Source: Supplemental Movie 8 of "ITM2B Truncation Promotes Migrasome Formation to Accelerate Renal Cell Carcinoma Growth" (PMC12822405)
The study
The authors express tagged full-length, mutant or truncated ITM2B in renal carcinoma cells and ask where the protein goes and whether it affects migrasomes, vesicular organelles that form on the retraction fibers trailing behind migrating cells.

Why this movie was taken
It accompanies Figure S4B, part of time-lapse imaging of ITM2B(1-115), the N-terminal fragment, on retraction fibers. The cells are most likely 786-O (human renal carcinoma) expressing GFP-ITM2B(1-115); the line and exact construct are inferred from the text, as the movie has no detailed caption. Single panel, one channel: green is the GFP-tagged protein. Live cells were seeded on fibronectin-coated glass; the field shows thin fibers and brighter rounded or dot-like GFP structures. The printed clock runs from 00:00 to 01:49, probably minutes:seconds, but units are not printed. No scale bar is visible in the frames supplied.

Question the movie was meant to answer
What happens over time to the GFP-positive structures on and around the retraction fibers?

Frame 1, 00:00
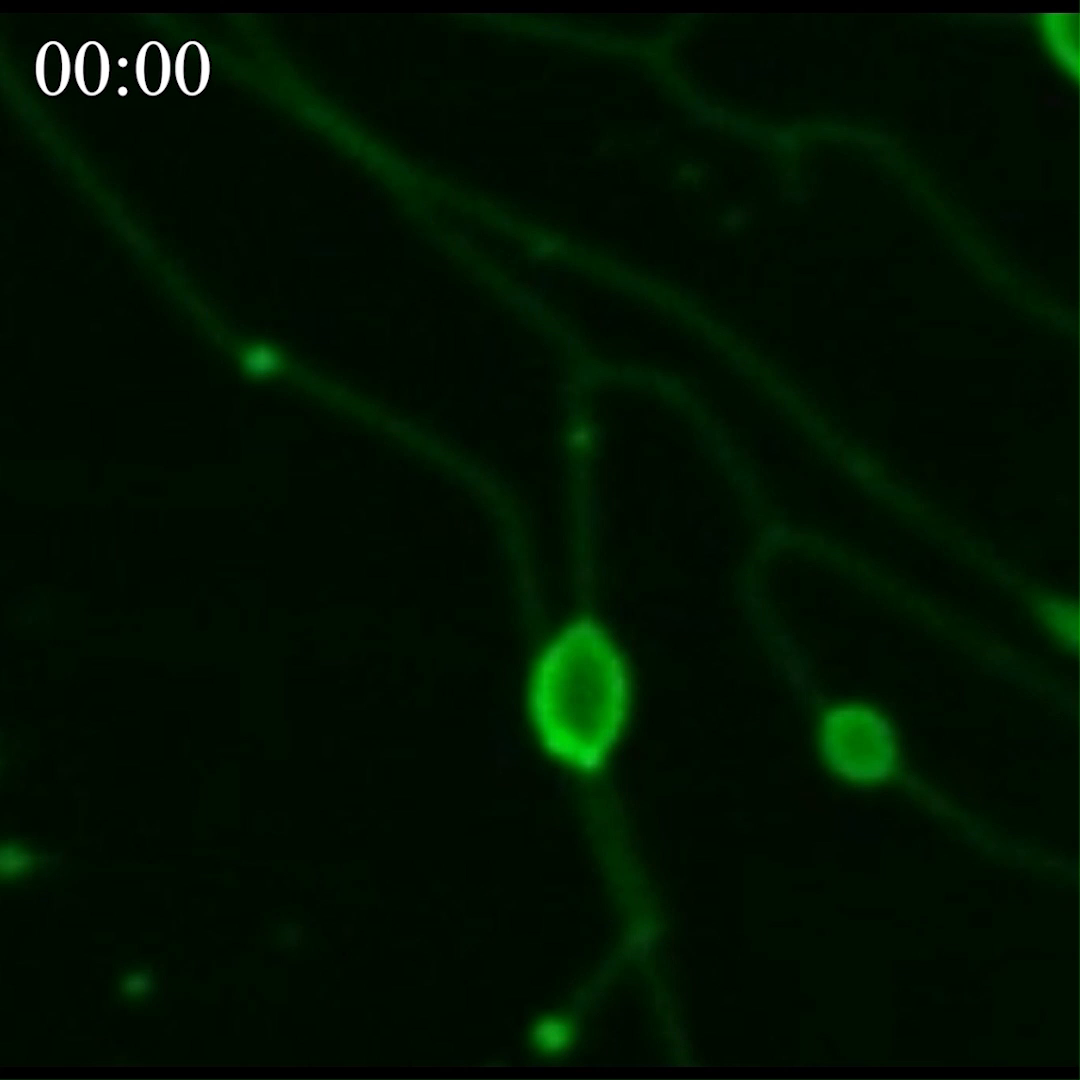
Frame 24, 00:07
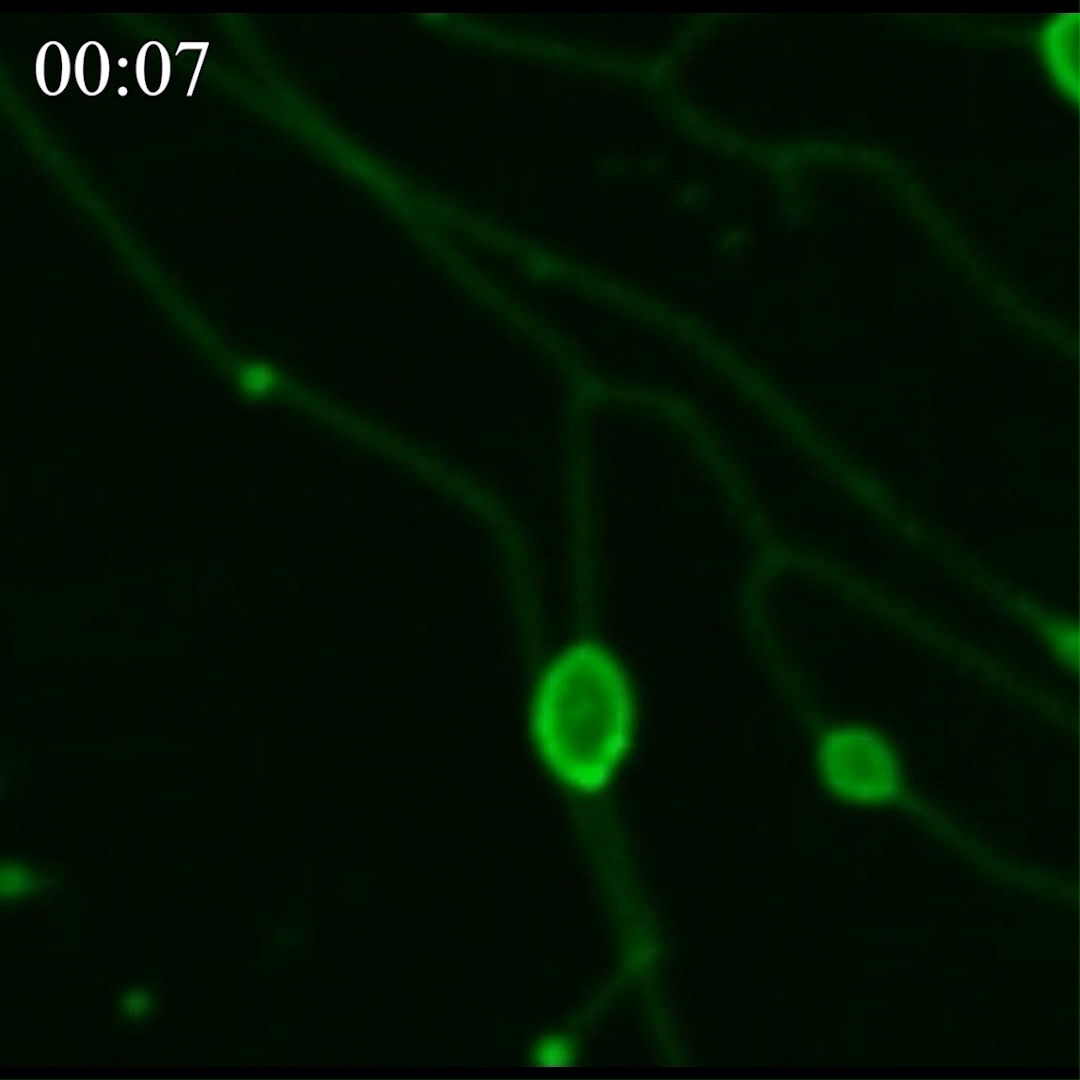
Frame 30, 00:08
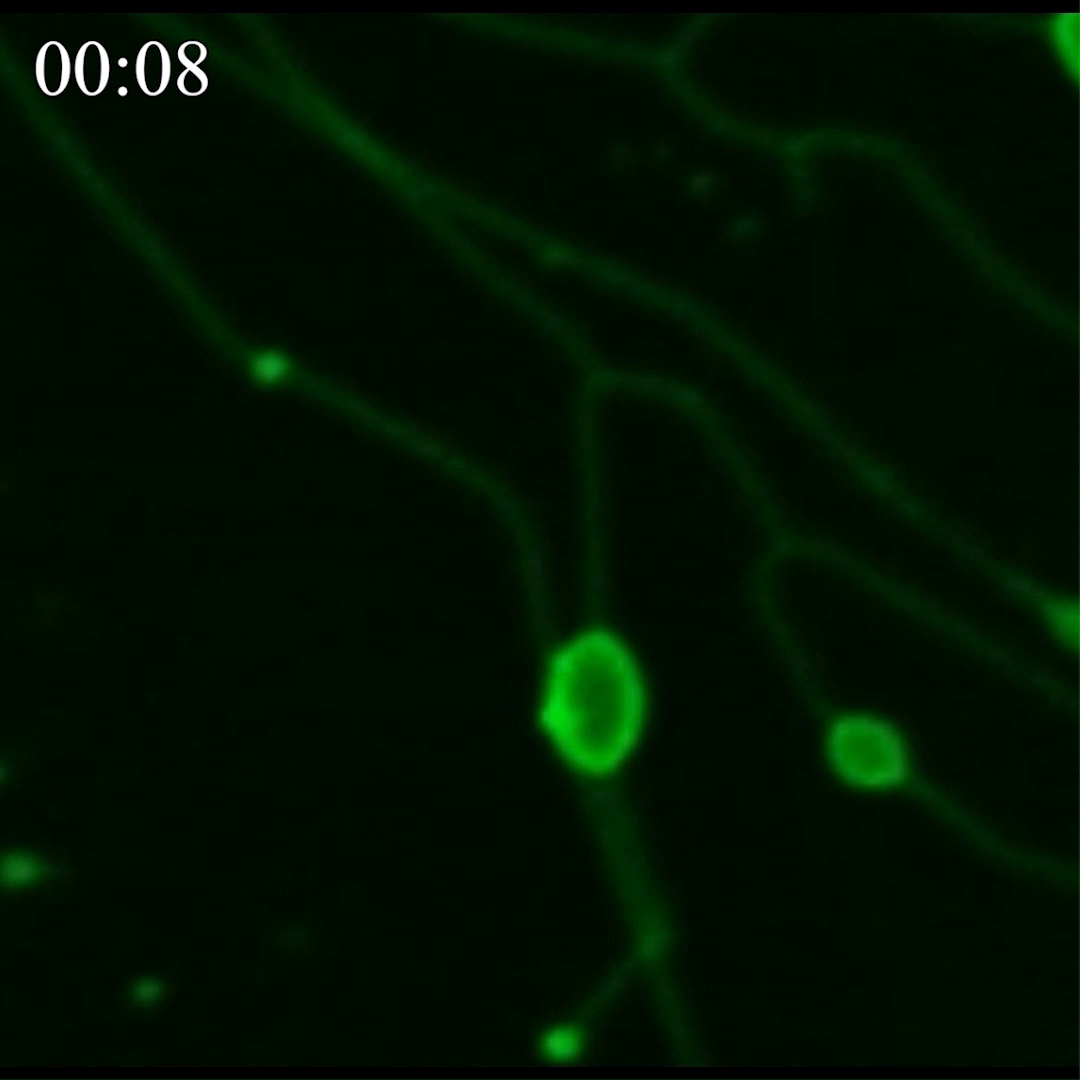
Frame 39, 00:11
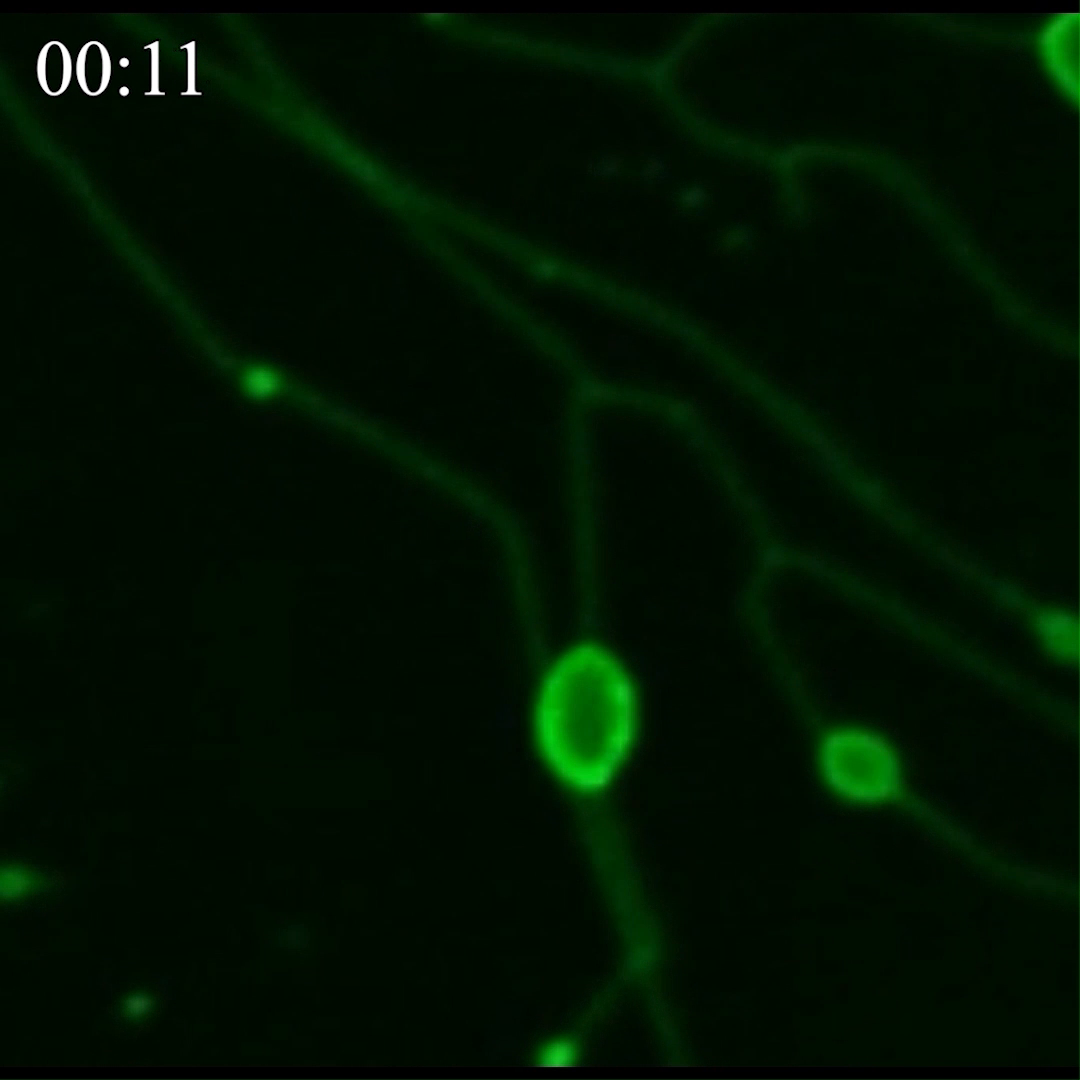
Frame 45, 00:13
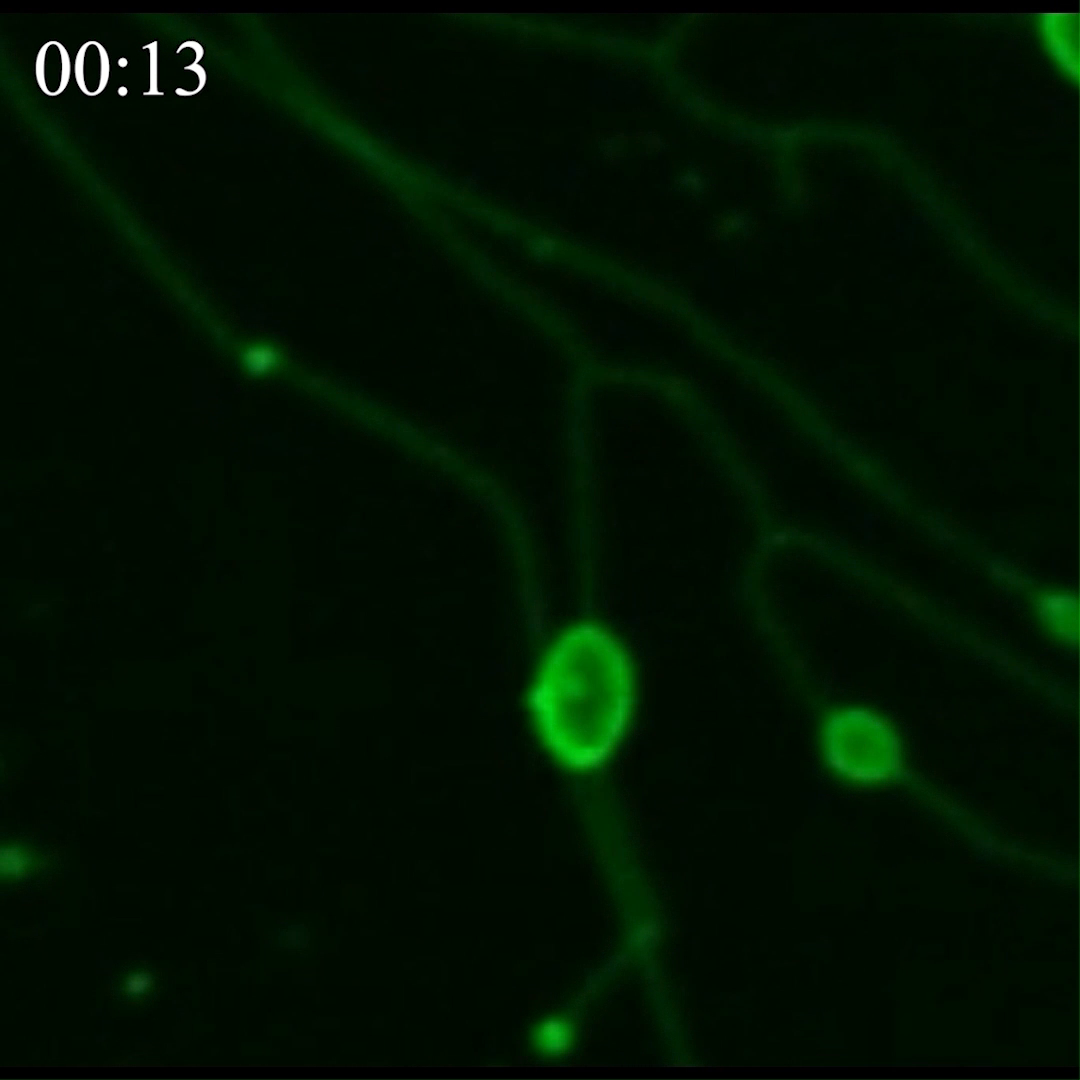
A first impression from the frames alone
Mobile bright bodies deform the larger vesicle's outline and stay rim-associated, while the neighbouring vesicle stays smooth. Seen: knobs repeatedly bulge beyond the larger vesicle's outline on either flank, at both shoulders and at the poles. Up to about three sites coexist (frames 194-195). The same sites are revisited after nearly smooth intervals (frames 39, 285, 342, then a knob at 345). The smaller vesicle, in the same field and plane, never shows a knob. Bright spots are at the rim far more often than in the dim interior (clear interior cases are few: frames 45, 51 and 224). Inference: if the imaging plane cuts the vesicle midway, bodies free in the lumen should appear inside more often. The bias therefore suggests bodies attached to the membrane, pressed against it, or stuck to its outer face. The background predicts neither such mobile deforming units nor a difference between neighbours. Vesicles captured on the outside, internal vesicles and curved protein domains all remain possible.

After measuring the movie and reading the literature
Restless bright specks stud one migrasome's edge
One large migrasome has small bright specks at its edge whose positions change from image to image and bulge out in 63 of 119 images, against 1 of 119 for its smooth neighbour; the paper already marks these specks with arrowheads and proposes that they feed swelling.

A migrasome is a membrane swelling on the thin fibres a crawling cell leaves behind. Here two sit side by side, both outlined by GFP-ITM2B(1-115). The first reader said that the larger has mobile bright bodies pushing out its outline and that the smaller does not. The contrast is real: a bulge above 4 pixels appears in 63 of 119 distinct images of the larger vesicle and in 1 of 119 of the smaller. Both share every image and nothing is clipped, so noise, focus or bleaching cannot explain it. This is one vesicle against one.

What could not be tested comes first. There is no 3D imaging, outer-face label or membrane-GFP control, so where the bodies lie and what they are remain open. No body could be followed: positions hardly persist between images. Movement is inferred, since bodies might appear and disappear, and revisiting of sites is not shown. The clock is probably hours:minutes, about 55 s per image. Interior spots are also commoner than first stated, in up to 54 images at a permissive threshold.

The position evidence points both ways. At knobs the extra light is centred about 0.37 micrometres outside the usual ridge and the lumen does not change, which favours outer-face bodies or buds. But the ridge and inner edge also shift outwards, as expected if something pushes from within, and I selected outward edges. I give outside or outward-budding 0.5.

None of five other movies showed the behaviour by eye, but only Movie 7 is a fair test and it is apparently the same field: 1 of 82 images above 4 pixels, 9 above 3, and some rim-brightness outliers in 12. Others are small, with outline outliers that look like corners or attachments.

The paper already shows these bodies. Fig. S4B arrows them in every panel and the text says that ITM2B-rich vesicles facilitate swelling and may provide material. The movie neither proves nor excludes this. The knobbed vesicle's area grew 8.6% and the smooth one 20%, and body number stayed level, but two vesicles of different size are no test.

The nearest other work opened reports vesicles carried into migrasomes that fuse with the membrane from inside, and mobile tetraspanin domains on model membranes. The finding is real and in the source paper; only the measured contrast and an unproven outward position are added.

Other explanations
1) Internal vesicles docked at, and pushing on, the membrane (0.3). For: inner edge and ridge shift outwards, interior spots, and published vesicles inside migrasomes that fuse with the membrane (PMC11291916). Against: no extra luminal light, extra light mainly outside the ridge. 2) Membrane protein domains without a body (0.1). For: the paper reports fragment-TSPAN4 binding; mobile TSPAN4 domains are published (PMC9950420). Against: bulges up to 0.23 um. 3) Short-lived protrusions of the migrasome's own membrane (0.07); position data cannot exclude them. 4) Noise, compression, drift, focus or clipping (<0.03): the neighbour in the same images is smooth, each vesicle was centred, nothing is clipped. 5) Paper's reading that the bodies feed swelling: neither shown nor excluded. At half-maximum the knobbed vesicle's area grew 8.6%, the smooth one 20%; at fixed threshold about 11% and 36%, total light about 13% and 46%. Body number did not trend (3.95, 3.60, 3.90 per image by thirds). Two vesicles of different size and perhaps age cannot test this, and the knobbed one did grow.

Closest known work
Nearest is the source paper itself, PMC12822405 (opened in passages): same bodies, same vesicle, arrowed and called vesicles; what is left is the measured contrast with the neighbour and the unproven outward position. PMC11291916 (Cell Res 2024, opened in passages): nearest elsewhere; secretory vesicles move into migrasomes by Myosin-5a and VAMP2 puncta end on and fuse with the migrasome membrane. Same: delivered puncta reaching the membrane. Differs: luminal vesicles; no outward bulges in the passages read. PMC9950420 (Nat Commun 2023, opened in passages): mobile TSPAN4 puncta on tubes, domains moving onto swellings. Differs: model membranes, no protruding bodies in the passages read. PMC11103717 (opened in passages): migrasomes contain ~50 nm intraluminal vesicles. Differs: internal. PMC10120322: seen in search only.

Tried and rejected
A Fourier-residual outline mostly picked up poles and fibre attachments; replaced by a running-median baseline. Fixed-threshold growth is biased by brightening, so half-maximum values are preferred; both are reported and agree in direction. Following bodies, or the fibre punctum into the vesicle, failed: positions decorrelate and the bead detector jumped. One script failed and was repaired. Movie 10 and the cropped Movie 9 vesicle are unusable, and a check counts include some repeated images (160 instead of 119 for the main movie). A tetraspanin-domain search gave no closer match among the listed titles and openings.

